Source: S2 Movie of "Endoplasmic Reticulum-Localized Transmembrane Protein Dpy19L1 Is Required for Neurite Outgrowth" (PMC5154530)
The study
The authors ask where the multi-transmembrane protein Dpy19L1 sits inside cells, using COS-7 cells and embryonic mouse cortical neurons, and what it does in developing neurons.

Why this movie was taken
It follows the protein and an endoplasmic reticulum (ER) marker together in living cells. COS-7 cells were co-transfected with pDpy19L1-GFP (mouse Dpy19L1 fused to GFP) and pDsRed2-ER (a red fluorescent ER marker); no drug treatment is mentioned. It is a single merged panel. GFP appears green; DsRed2-ER appears to be shown in magenta (colours inferred from the frames), so pixels with both signals look whitish. Cells may differ in how much of each plasmid they express. Laser confocal imaging began about 24 h after transfection: two optical sections 5 µm apart, every 5 min for 4 h (48 frames). How the two sections were combined is not stated. No scale bar or clock is visible in the frames checked.

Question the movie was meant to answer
How are Dpy19L1-GFP and the ER marker distributed relative to each other in living cells, and does either distribution change over time?

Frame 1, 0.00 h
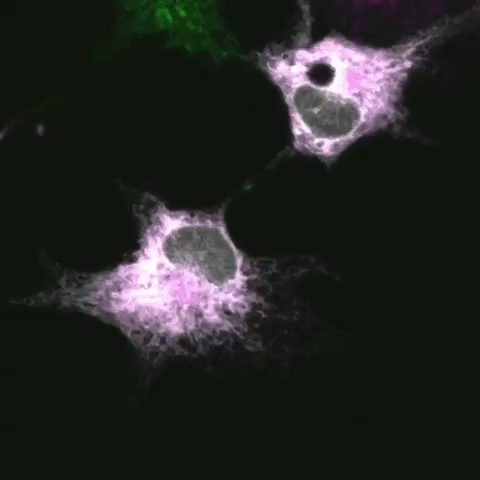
The ER in these COS-7 cells is a single continuous membrane system: it wraps the nucleus as the nuclear envelope, packs densely around it, and thins outward into a network of tubules that microtubules normally help to extend and remodel. DsRed2-ER reports this compartment, while Dpy19L1-GFP is a multi-pass membrane protein. The movie asks whether the protein stays with the ER as it remodels or also moves elsewhere.

At the start, Dpy19L1-GFP already largely follows the ER in two co-expressing cells. Both signals share the nuclear rims, the dense perinuclear ER and, most tellingly, the lacy peripheral tubules of the lower cell, where crowding and saturation confuse the overlap less. The marker outweighs Dpy19L1-GFP in a patch beside each nucleus, perhaps a region with relatively less of the protein. One neighbour shows almost only Dpy19L1-GFP and another only faint marker, which suggests unequal plasmid expression and argues against simple bleed-through between channels.

The upper cell holds a round compartment, probably a vacuole or large lipid droplet, that excludes both proteins and abuts the nucleus. The weak nuclear haze probably comes from ER above or below, and the bright internal fold may be an envelope infolding. One frame cannot show dynamics.

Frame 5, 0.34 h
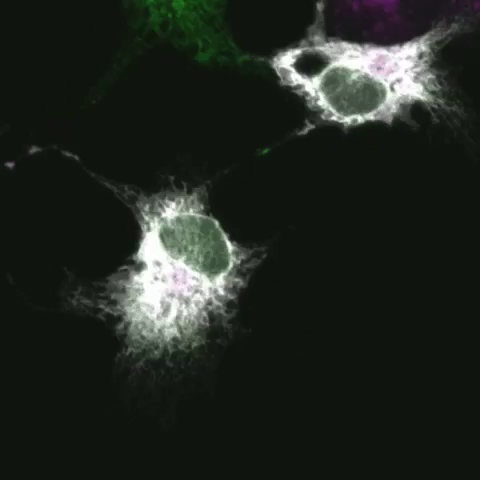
The ER is being pulled into a new shape as both cells move, and Dpy19L1-GFP stays with it. In the lower cell, ER tubules withdraw from one flank over about the first 10 minutes, while others spread from the opposite edges and occupy a thin, beaded process. Both proteins share the surviving and newly occupied ER, which suggests that they follow the same membrane, probably carried by microtubules and changes in cell shape.

The upper cell flattens and its nucleus shifts. The dark compartment stretches into an oval, favouring a deformable vacuole over a stiff lipid droplet. The marker-rich patch stays beside each nucleus but weakens; perhaps it surrounds the centrosome or Golgi.

Dpy19L1-GFP gains relative to marker across both cells at once, so bleaching, focus or ongoing expression is likelier than protein relocation. One Dpy19L1-GFP-rich spot persists on the intercellular thread, moving with it, and could be a small non-ER deposit.

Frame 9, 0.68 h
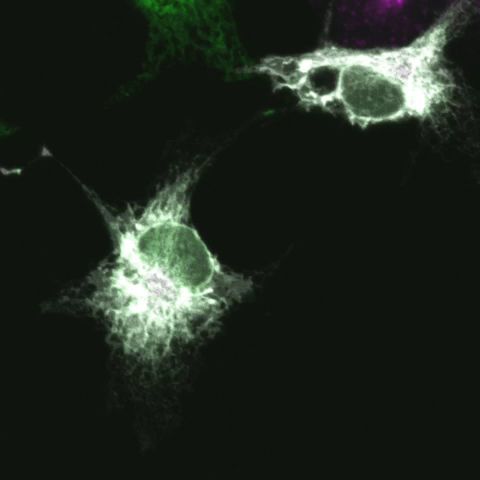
The lower cell is extending ER toward its neighbour while the ER elsewhere reorganises, and Dpy19L1-GFP still travels with the marker. From about 0.5 h, blunt tubules beside its nucleus draw out into a tapering, aligned bundle that enters the base of the intercellular thread, probably along microtubules as the cell stretches. Both proteins fill this new extension, which strengthens the case that Dpy19L1 resides in ER membrane.

The upper cell withdraws its short process facing the thread, and its ER opens into a coarse mesh on the side nearest the Dpy19L1-GFP-only neighbour. Its dark compartment rounds up again, so the oval was a reversible deformation, consistent with a soft vacuole.

Dpy19L1-GFP keeps gaining on the marker, including over the nucleus and in the marker-rich patches, without a new destination. The marker-only neighbour has not clearly dimmed, which weakens simple DsRed2 bleaching; continued expression or focus remain possible. The Dpy19L1-GFP-rich spot shifts with the thread.

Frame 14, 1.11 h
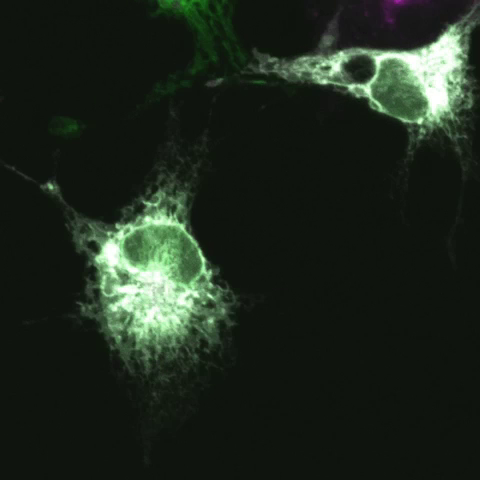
The upper cell polarises and pulls itself taut, and its ER follows with Dpy19L1-GFP still in it. Its nucleus and vacuole shift together away from the thread, its side facing the lower cell smooths into an arc, and its ER draws into a narrow wedge toward the Dpy19L1-GFP-only neighbour. By about 0.85 h a second slender process joins a first one below its nucleus, and both lengthen and fill with sparse tubules carrying both proteins. They could be new protrusions or tethers left as the body moves. A tiny ring of ER now sits on the nuclear edge facing the lower cell, perhaps around a small vesicle or droplet.

The lower cell becomes more compact: ER withdraws from both flanks, and the aligned bundle loosens into a mesh after 0.94 h, so that extension was transient. Streaks over its nucleus now fan from perinuclear ER, favouring overlying or underlying ER over an envelope infolding.

Since the start, Dpy19L1-GFP has nearly doubled relative to the marker in both cells: its signal rose while the marker fell by over a quarter. Marker bleaching alone would not raise GFP, and the marker-only neighbour is no dimmer than at 0.00 h; ongoing expression or focus could contribute. The marker-rich patches fade, but GFP there is near saturation, so a real loss cannot be judged. The Dpy19L1-GFP-rich spot swings to lie along the upper cell's edge.

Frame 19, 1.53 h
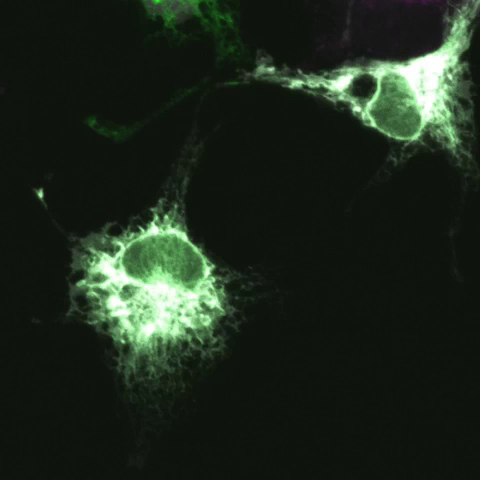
Both cells are pulling in and redirecting their thin extensions, and the ER inside moves with them, still carrying Dpy19L1-GFP. The lower cell's long beaded process loses its far end by about 1.28 h and recoils into a short thread with a bright tip holding both proteins, probably because an adhesion let go. Its ER toward the upper neighbours narrows to a slim strand, while fine tubules spread from the opposite flank after 1.36 h.

Under the upper cell's nucleus, an oblique branch appears at 1.28 h as the original process withdraws, so this is active replacement as well as passive tethering. The vacuole's profile shrinks slightly and the nucleus curves around it; fluid loss or a change in focal position could explain this.

The Dpy19L1-GFP-rich neighbour draws in its bulbous tail, whose link to the body thins. Its body now shows a whitish area, so it probably carries some marker too. The marker-only neighbour stays in view but dims, while the marker in the two co-expressing cells holds steady; its dimming therefore probably reflects its own position or focus rather than bleaching.

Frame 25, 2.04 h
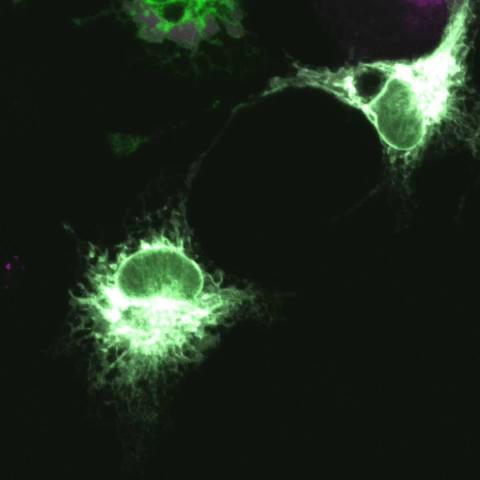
The lower cell reclaims its severed-looking tail and turns its ER toward the opposite flank. The bright tip slides inward while the thread shortens, and between 1.96 and 2.04 h most of its signal disappears, probably as its ER drains into the cell. Meanwhile a pointed fan of tubules spreads from the other flank as the nucleus moves away from the upper cell. Both proteins remain together throughout.

The lower cell's strand toward its neighbours narrows to a fine thread that meets the tip of the upper cell's arm, where the Dpy19L1-GFP-rich spot now sits. The upper cell's long thread beyond the nucleus fades. The vacuole regains size and the nuclear dent relaxes, so the earlier shrinkage was not progressive fluid loss.

The Dpy19L1-GFP-rich neighbour, now further in view, clearly carries marker: rounded patches of it sit among Dpy19L1-GFP-rich membranes. DsRed2-ER usually fills the ER lumen, so these could be swollen cisternae, or marker aggregates. Overlap is therefore cell-dependent. Its tail bulb stays behind while the connecting thread breaks into beads, so that end may be being shed. Isolated marker-only puncta beyond the lower cell have no visible owner.

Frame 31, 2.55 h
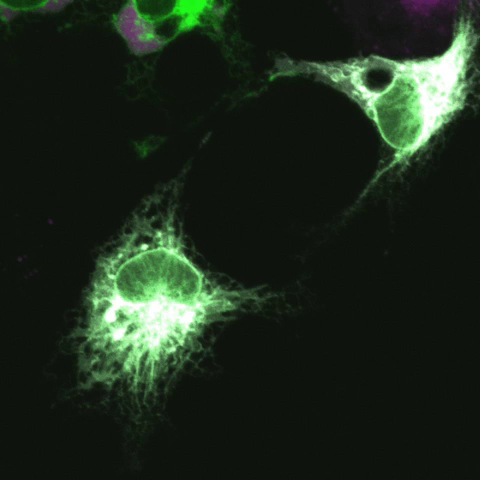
Both cells are rerouting ER between extensions, and Dpy19L1-GFP and the marker still move together. The upper cell steadily feeds ER into the oblique process beneath its nucleus: a faint thread becomes a tapering strand reaching toward the lower cell's flank by 2.55 h. Its lacy outer ER pulls into a straighter edge. The lower cell's older strand separates from the upper cell's arm by about 2.47 h and leaves a stub ending in a small bead, probably through a broken contact.

In the lower cell, tubules straighten and radiate from beside the nucleus, which is now flat on that side; nuclear streaks converge there too and blur its edge. This resembles ER aligned on microtubules from a centrosome, though neither is labelled. Compact bright ER bodies stand out from about 2.3 h, with small dark, vacuole-like spaces beside them; saturation hides their protein ratio.

In the Dpy19L1-GFP-rich neighbour, the marker-rich patches consolidate into one larger domain, so relative enrichment differs within a cell. Two Dpy19L1-GFP-rich segments now lie near the old junction. The earlier spot has stretched in line with that neighbour's thin process, so it may be neighbour membrane; a second streak lines the upper cell's arm and may be its own.

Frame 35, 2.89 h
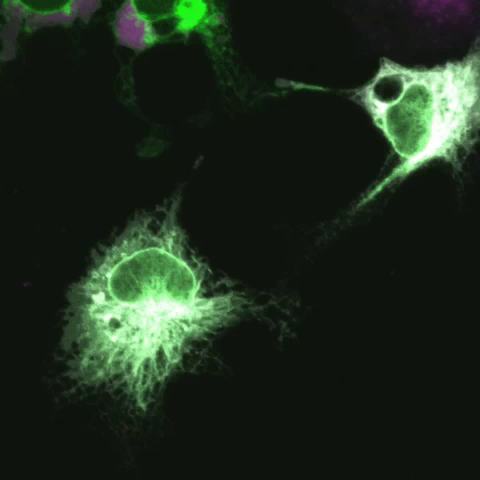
The upper cell is shifting its ER out of the arm facing its neighbours and into the oblique process beneath the nucleus. The process changes from a thin strand into a thick, tapering bundle, mostly by 2.72 h, while the arm empties to a filament and the ER on the opposite side fans out. Microtubule-guided ER movement and cell repolarisation would explain both. Both proteins enter the bundle; its stronger Dpy19L1-GFP tint may partly reflect less saturation than in the cell body.

The Dpy19L1-GFP-rich streak moves with the retracting arm, away from the neighbour's own process, so it is probably material in the arm, although neighbour membrane pulled along by adhesion remains possible.

The lower cell's bright ER bodies shrink or disperse, and one of the dark vacuole-like spaces beside them becomes round and distinct by 2.89 h. Its ER spreads into a more continuous, possibly sheet-like veil on the flank away from the upper cell, while the straight tubules reorganise into a mesh. Next to the Dpy19L1-GFP-rich neighbour, a second nuclear rim with its own marker-rich patch comes into view. In the co-expressing cells, Dpy19L1-GFP gains no clear separate destination.

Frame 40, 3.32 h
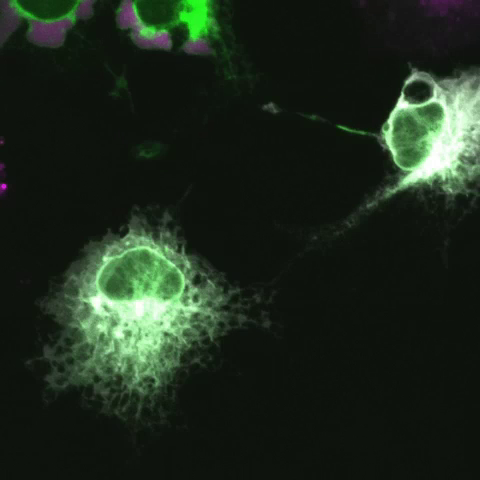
The upper cell is moving away from its neighbours, and its ER shifts toward the advancing side, leaving the nucleus and vacuole at the trailing edge. The oblique process, thick until about 3.06 h, then thins and its dense base shortens to leave beaded tubules, so its loading was temporary and it now resembles a trailing tail. Both proteins follow.

The old arm narrows to a thread. Its Dpy19L1-GFP-rich segment slides toward the cell body while the greyish tip moves little and the neighbour's process recedes. This favours material carried within or along the arm, though a torn-off neighbour fragment remains possible.

In the lower cell, straight tubules give way from about 3.06 h to a polygonal mesh spreading around the cell, perhaps as tubules branch and fuse. The vacuole-like space briefly enlarges around 2.98 h, then becomes fainter and is hard to make out by 3.32 h; it may be shrinking or simply covered by ER. Dpy19L1-GFP stays with the marker throughout.

In the Dpy19L1-GFP-rich neighbour, the marker-rich domain spreads into several lobes around the nucleus, so its consolidation was not lasting.

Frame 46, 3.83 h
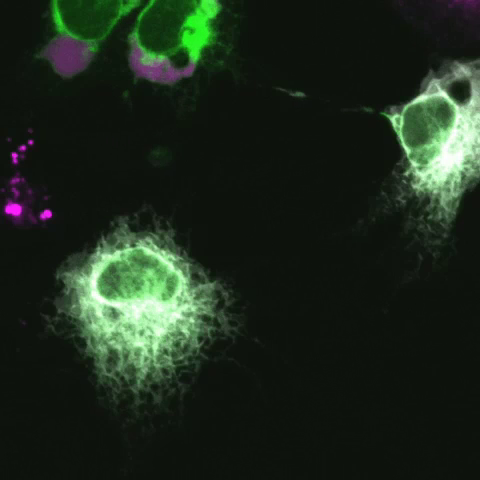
The upper cell swaps one ER extension for another, and Dpy19L1-GFP follows the marker through both. Its oblique tail empties, mostly by 3.57 h, while tubules spread beneath the nucleus into a broad, branching lobe by 3.83 h, probably along reoriented microtubules. The vacuole slides off the nucleus from about 3.66 h, so they were neighbours rather than firmly attached. The Dpy19L1-GFP-rich segment shortens into the cell's corner and the greyish tip drifts after the cell, strengthening the case that both belong to this arm.

The lower cell withdraws ER from both flanks after 3.49 h into a denser mesh, with no new Dpy19L1-GFP destination. A vacuole-like space is visible again near its earlier site from 3.40 h.

A dark gap separates the two nuclei of the Dpy19L1-GFP-rich neighbour, so these are probably two cells. Marker-rich lobes gather into a rounded mass in one and a crescent in the other. Both bodies also hold moderate Dpy19L1-GFP, which reaches their edges, as expected for swollen ER with protein in its membrane and marker in its lumen. The very bright Dpy19L1-GFP mass holds little marker. Overexpressed ER membrane proteins can stack ER membranes, not always through the fluorescent tag (calnexin, PMC2737311), and that could explain it.

Marker-only puncta enter as a drifting cluster, perhaps aggregates in lysosomes of another cell; DsRed can aggregate there (mitochondrial DsRed, PMC9674635).

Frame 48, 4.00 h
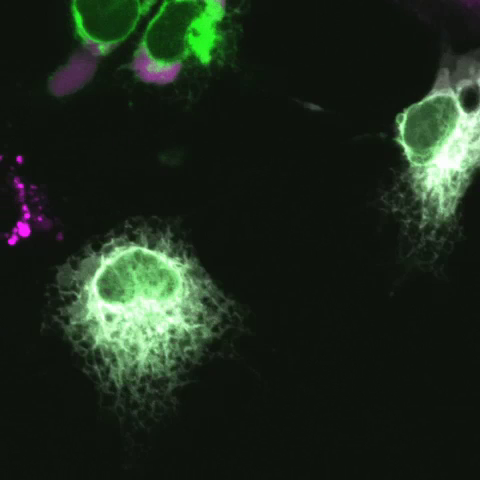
The ER keeps remodelling to the end, and Dpy19L1-GFP remains with it. In the lower cell, the compact mesh loosens into clearer polygons around the flanks, while pale, sheet-like patches persist beside the nucleus; tubule branching and fusion probably drive this. The upper cell's broad lobe resolves into a branching network, and the pale veil on its opposite side reaches further outward by 4.00 h. Both proteins occupy each region.

The upper cell's arm is nearly empty, and its Dpy19L1-GFP-rich corner has almost disappeared, leaving a faint wisp; reabsorption into the cell's ER would explain this. The small ER ring on the nuclear edge beside it is the one seen there since about 0.8 h, so it is a persistent vesicle-like structure and not the end of the arm. The detached tip keeps drifting after the upper cell, faster than the neighbours move, which again suggests it came from that cell.

In those neighbours, one marker-rich mass stretches into an oval bulb away from its nucleus and the other contracts into a cap. Such pliability, with Dpy19L1-GFP still reaching their edges, favours marker-filled, distended ER over rigid aggregates. Marker-only puncta rearrange into a string, probably inside a moving cell.

Over 4 h, Dpy19L1-GFP shows no lasting move to another compartment in the co-expressing cells, consistent with ER residence.

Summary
In these COS-7 cells the ER is one continuous membrane system, running from the nuclear envelope through dense perinuclear membrane to peripheral tubules. Its reach changes as the cells move, and Dpy19L1-GFP goes with it. At 0.00 h both proteins already share nuclear rims and outer tubules. The lower cell sends an aligned ER bundle toward its neighbour by 0.68 h, loses it by 1.11 h, and recoils its beaded process between about 1.28 and 2.04 h. Its last strand toward the upper cell parts by about 2.47 h. After radiating around 2.55 h, its tubules form a polygonal mesh by 3.32 h that persists to 4.00 h. The upper cell loads an oblique process by 2.89 h, empties it by about 3.57 h, and spreads a branching lobe by 4.00 h while its old arm is nearly emptied. Microtubule transport, tubule fusion and changing cell shape probably drive this; none is labelled here, although another movie of this study shows Dpy19L1-GFP along microtubules. Dpy19L1-GFP roughly doubled relative to the marker by about 2.3 h, mostly in the first hour, then fell back slightly, without a new destination.

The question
The movie answers partly. In the two co-expressing cells, Dpy19L1-GFP and DsRed2-ER overlap in nuclear rims and resolvable tubules at every stage (clearest at 0.00, 1.11, 3.32 and 4.00 h). Both distributions change as the ER remodels, but together, with no lasting move of Dpy19L1-GFP elsewhere. This supports ER residence. The overlap is not uniform: the Dpy19L1-GFP-rich neighbours separate the two signals strongly (2.04, 3.32, 4.00 h), though their marker-rich bodies still hold some Dpy19L1-GFP. The early ratio change combines rising GFP with falling marker, so marker bleaching alone does not explain it; expression or focus may contribute. Saturation, the unstated combination of sections, overexpression and the absence of other organelle markers leave minor non-ER pools and the endogenous protein's location untested.

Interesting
1. Dpy19L1-GFP-rich neighbours, probably two cells by the end, hold marker-rich bodies beside a bright Dpy19L1-GFP mass with little marker (2.04–4.00 h). The bodies change shape freely and Dpy19L1-GFP reaches their edges, which fits distended ER with lumenal marker inside; the bright mass may be stacked ER membrane caused by high expression. The separation is clear; the cause is uncertain. Titrating expression, electron microscopy and photobleaching one body to test lumenal continuity would help.

2. The lower cell's nucleus becomes flat-sided where ER tubules converge (about 2.04–4.00 h). Centrosome-based microtubules, or crowded ER, may press on it. The flattening is clear, but streaks of overlying ER exaggerate any notch, and the mechanism is a guess. Imaging tubulin and a centrosome marker, then adding nocodazole, would test this.

3. A marker-rich patch beside each nucleus at 0.00 h can no longer be distinguished by 1.11 h. Dpy19L1 may initially be sparse in an ER subdomain, or the marker may include Golgi-region material; the ratio drift and near-saturated GFP there could also mask it. Confidence is low. Unsaturated ratio imaging with a Golgi marker, swapped fluorophores and bleaching controls would distinguish these.

